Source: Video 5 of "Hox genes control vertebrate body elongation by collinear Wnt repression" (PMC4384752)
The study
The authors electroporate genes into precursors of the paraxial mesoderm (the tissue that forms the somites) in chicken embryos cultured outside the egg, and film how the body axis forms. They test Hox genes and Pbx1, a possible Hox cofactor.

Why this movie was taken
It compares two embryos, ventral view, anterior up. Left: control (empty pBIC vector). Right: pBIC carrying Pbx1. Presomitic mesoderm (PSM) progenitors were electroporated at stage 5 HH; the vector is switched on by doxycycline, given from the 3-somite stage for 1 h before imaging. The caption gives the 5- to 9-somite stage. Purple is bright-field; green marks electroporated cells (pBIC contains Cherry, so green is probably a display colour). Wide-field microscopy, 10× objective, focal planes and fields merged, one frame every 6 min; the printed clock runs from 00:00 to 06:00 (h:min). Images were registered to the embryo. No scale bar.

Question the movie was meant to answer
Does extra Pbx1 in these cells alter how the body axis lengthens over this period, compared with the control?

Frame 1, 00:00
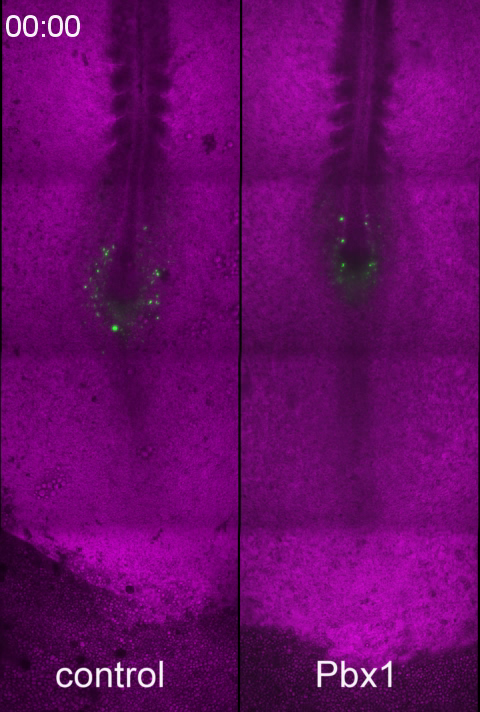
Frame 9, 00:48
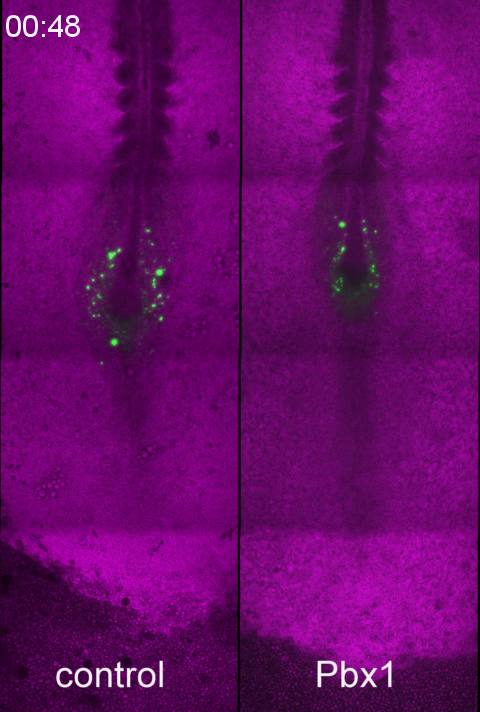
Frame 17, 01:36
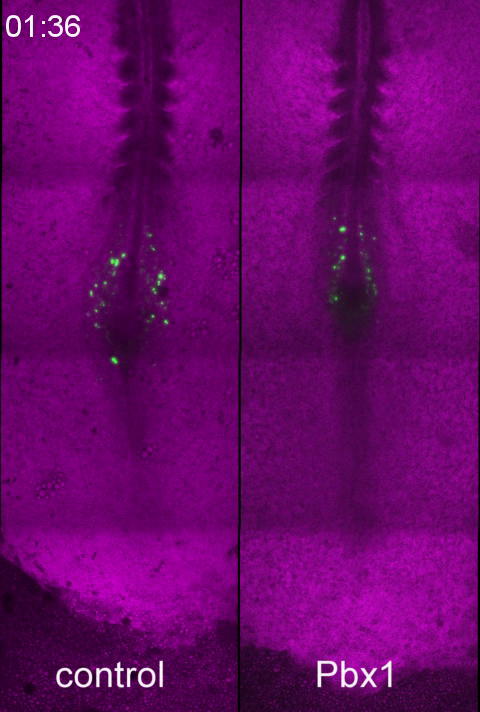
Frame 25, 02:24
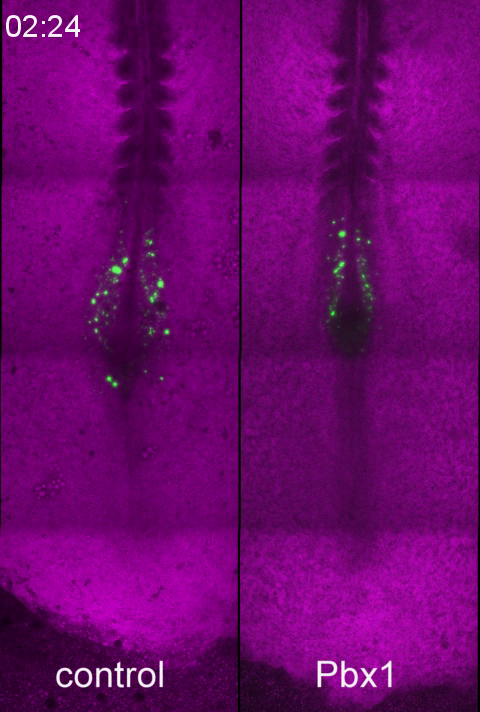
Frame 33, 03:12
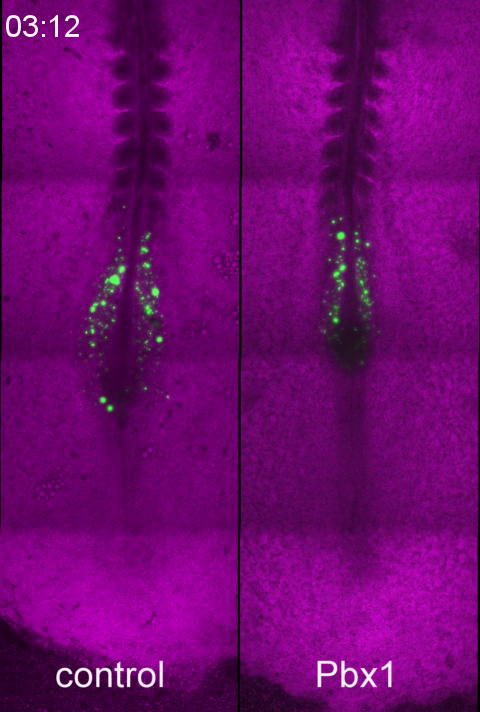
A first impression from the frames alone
Tissue behind the control axis moves tailward about as fast as the axis end, while droplets in the same region stay still. Seen: dark marks riding on the posterior area pellucida, and a dark spot at the area opaca margin, move tailward by nearly the same distance as the tail-end labelled cell. The gap between that cell and one such mark is almost unchanged from 00:00 to 04:00. Two groups of round refractile droplets hold their place throughout, and the foremost labelled PSM cells barely move. Inference: the axis end and the tissue behind it translate over the substrate almost as one sheet, so for the first hours the axis neither ploughs into nor compresses the tissue behind it. The notes report that the border moves, but not that it nearly matches the axis end. The axis could be pushing this tissue, or the spreading extraembryonic tissue could be pulling the axis. The movie cannot separate these. If there is a pull, a mesoderm-specific manipulation such as Pbx1 could be partly masked.

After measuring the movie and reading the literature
Tissue behind one chick tail travels with it
In one control chick embryo, most marks in the thin tissue behind the growing tail slid tailward about as far as a labelled tail cell in four hours, while droplets in the same view stayed still; other embryos matched this only part of the time.

What drives the movement could not be tested: no movie cuts the tissue, frees the area opaca or measures force. What follows is about motion.

Behind the tail of a chick embryo lies a thin transparent sheet, the posterior area pellucida, bounded by the yolky area opaca. In the one control embryo of this movie the first reader's observation holds. In four hours a labelled tail cell moved 90 px; 9 of 13 usable marks moved 85-102 px; 4 of 4 droplet groups moved no more than 4.3 px in six hours. The four other marks, on the flanks, moved only 61-73 px. Somites are nearly still after two hours, so drift is excluded, and the tracker recovered an imposed stretch.

The interpretation is partly right. The labelled cell is not the axis end. The dark node/tail-bud mass moved about 160 px in six hours against the cell's 129, and closed on two marks by 23% and 10%. So the strip behind the node does shorten, as expected where the streak is used up; further back, strain is near zero for about four hours.

The velocity map suggests two movements. Flank tissue accelerates smoothly from zero at somite level to tail speed near the area opaca, and the midline outruns it at axis level; near the area opaca the profile is flat. I read this as a stretching area pellucida plus an active midline, at about 0.55, by inference.

Other embryos repeat it only partly. In Videos 4 and 6, relative to the somites, tissue behind the axis was within 20% of the labelled front in 8 of 15 panel-windows and slower in 7; control panels gave 3 of 4. Brightening cells may exaggerate the front's speed. In Pbx1 both the mass and the tissue behind were slower, the tissue lagging the mass; one embryo. In Hoxa13 (Video 6) tissue behind was about a quarter slower than mutH in the only window comparing like anatomy, and T did not raise it there. Midline patches hint that this tissue outruns the slowed axis, but the labelled front contradicts it, so I give that 0.12.

The source paper measures somite-to-node distance only; Fig. 7L shows the Pbx1 slowing and Fig. 5 shows the border receding without marking it. The nearest opened paper shows that pulling at the area pellucida/area opaca boundary lengthens the axis. What remains new is a descriptive speed profile in an unperturbed control embryo: a modest example of a known coupling. Whether a pull masks Pbx1 is untested.

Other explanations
1. Axis pushes the tissue behind it (about 0.3). For: tissue behind is usually slower than the front, and slower in Pbx1 and in early Hoxa13, one embryo each. Against: flanks away from the axis also move; flat profile near the area opaca.
2. Area opaca spreading alone pulls everything (about 0.1). For: edge crawling is known to put the blastoderm under tension. Against: midline outruns flanks.
3. Registration or stage drift (under 0.03). Against: 4 of 4 droplet groups and the somites stay put.
4. Marks on another layer than the embryo (about 0.05). Against: the dense texture and the area opaca border move with them. Which layer the droplets lie on was not testable.
5. Pbx1 partly masked by a pull: untested, one embryo per condition here; Fig. 7L still shows a significant drop.

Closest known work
- Nearest: PMC11466625 (opened by keyword): pulling at the area pellucida/area opaca boundary of HH10-12 chick embryos lengthens the axis; under compression posterior extraembryonic tissue creeps. Same: coupling of axis and posterior tissue. Differs: imposed forces. Left as new: only the unperturbed speed profile of one control embryo.
- PMC10241863 (opened by keyword): membrane relaxation early reduces area pellucida expansion and axis length; high tension later stalls elongation. Differs: no tail-versus-tissue speed in the passages read.
- PMC12137940 (opened by keyword): tissue flows and epiboly pulling, at gastrulation stages, earlier than here.
- PMC9490332 (opened by keyword): edge cells drive expansion at 200-550 micrometres/h and generate tension; outer edge only.

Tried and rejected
- First velocimetry script gave no output; replaced by a check.
- Dark-mass centroid tracker stuck and jumped; the replacement also jumps at the seam near y355, so only endpoints checked against the images and whole-period slopes are used.
- Patch tracks caught on droplets, seams or lettering discarded; area opaca finder fails once the border leaves the frame.
- Video 8: velocities saturate at 3 px/frame, front tracker locked on lettering. Video 4 and 6 Hoxa13 fronts in the first window invalid (no bright cells at start).
- My earlier claims that Hoxa13 posterior tissue falls to under half the mutH speed and that T restores it were withdrawn: the late windows compare different anatomy, and T failed in the early window.
- Drift: rejected.

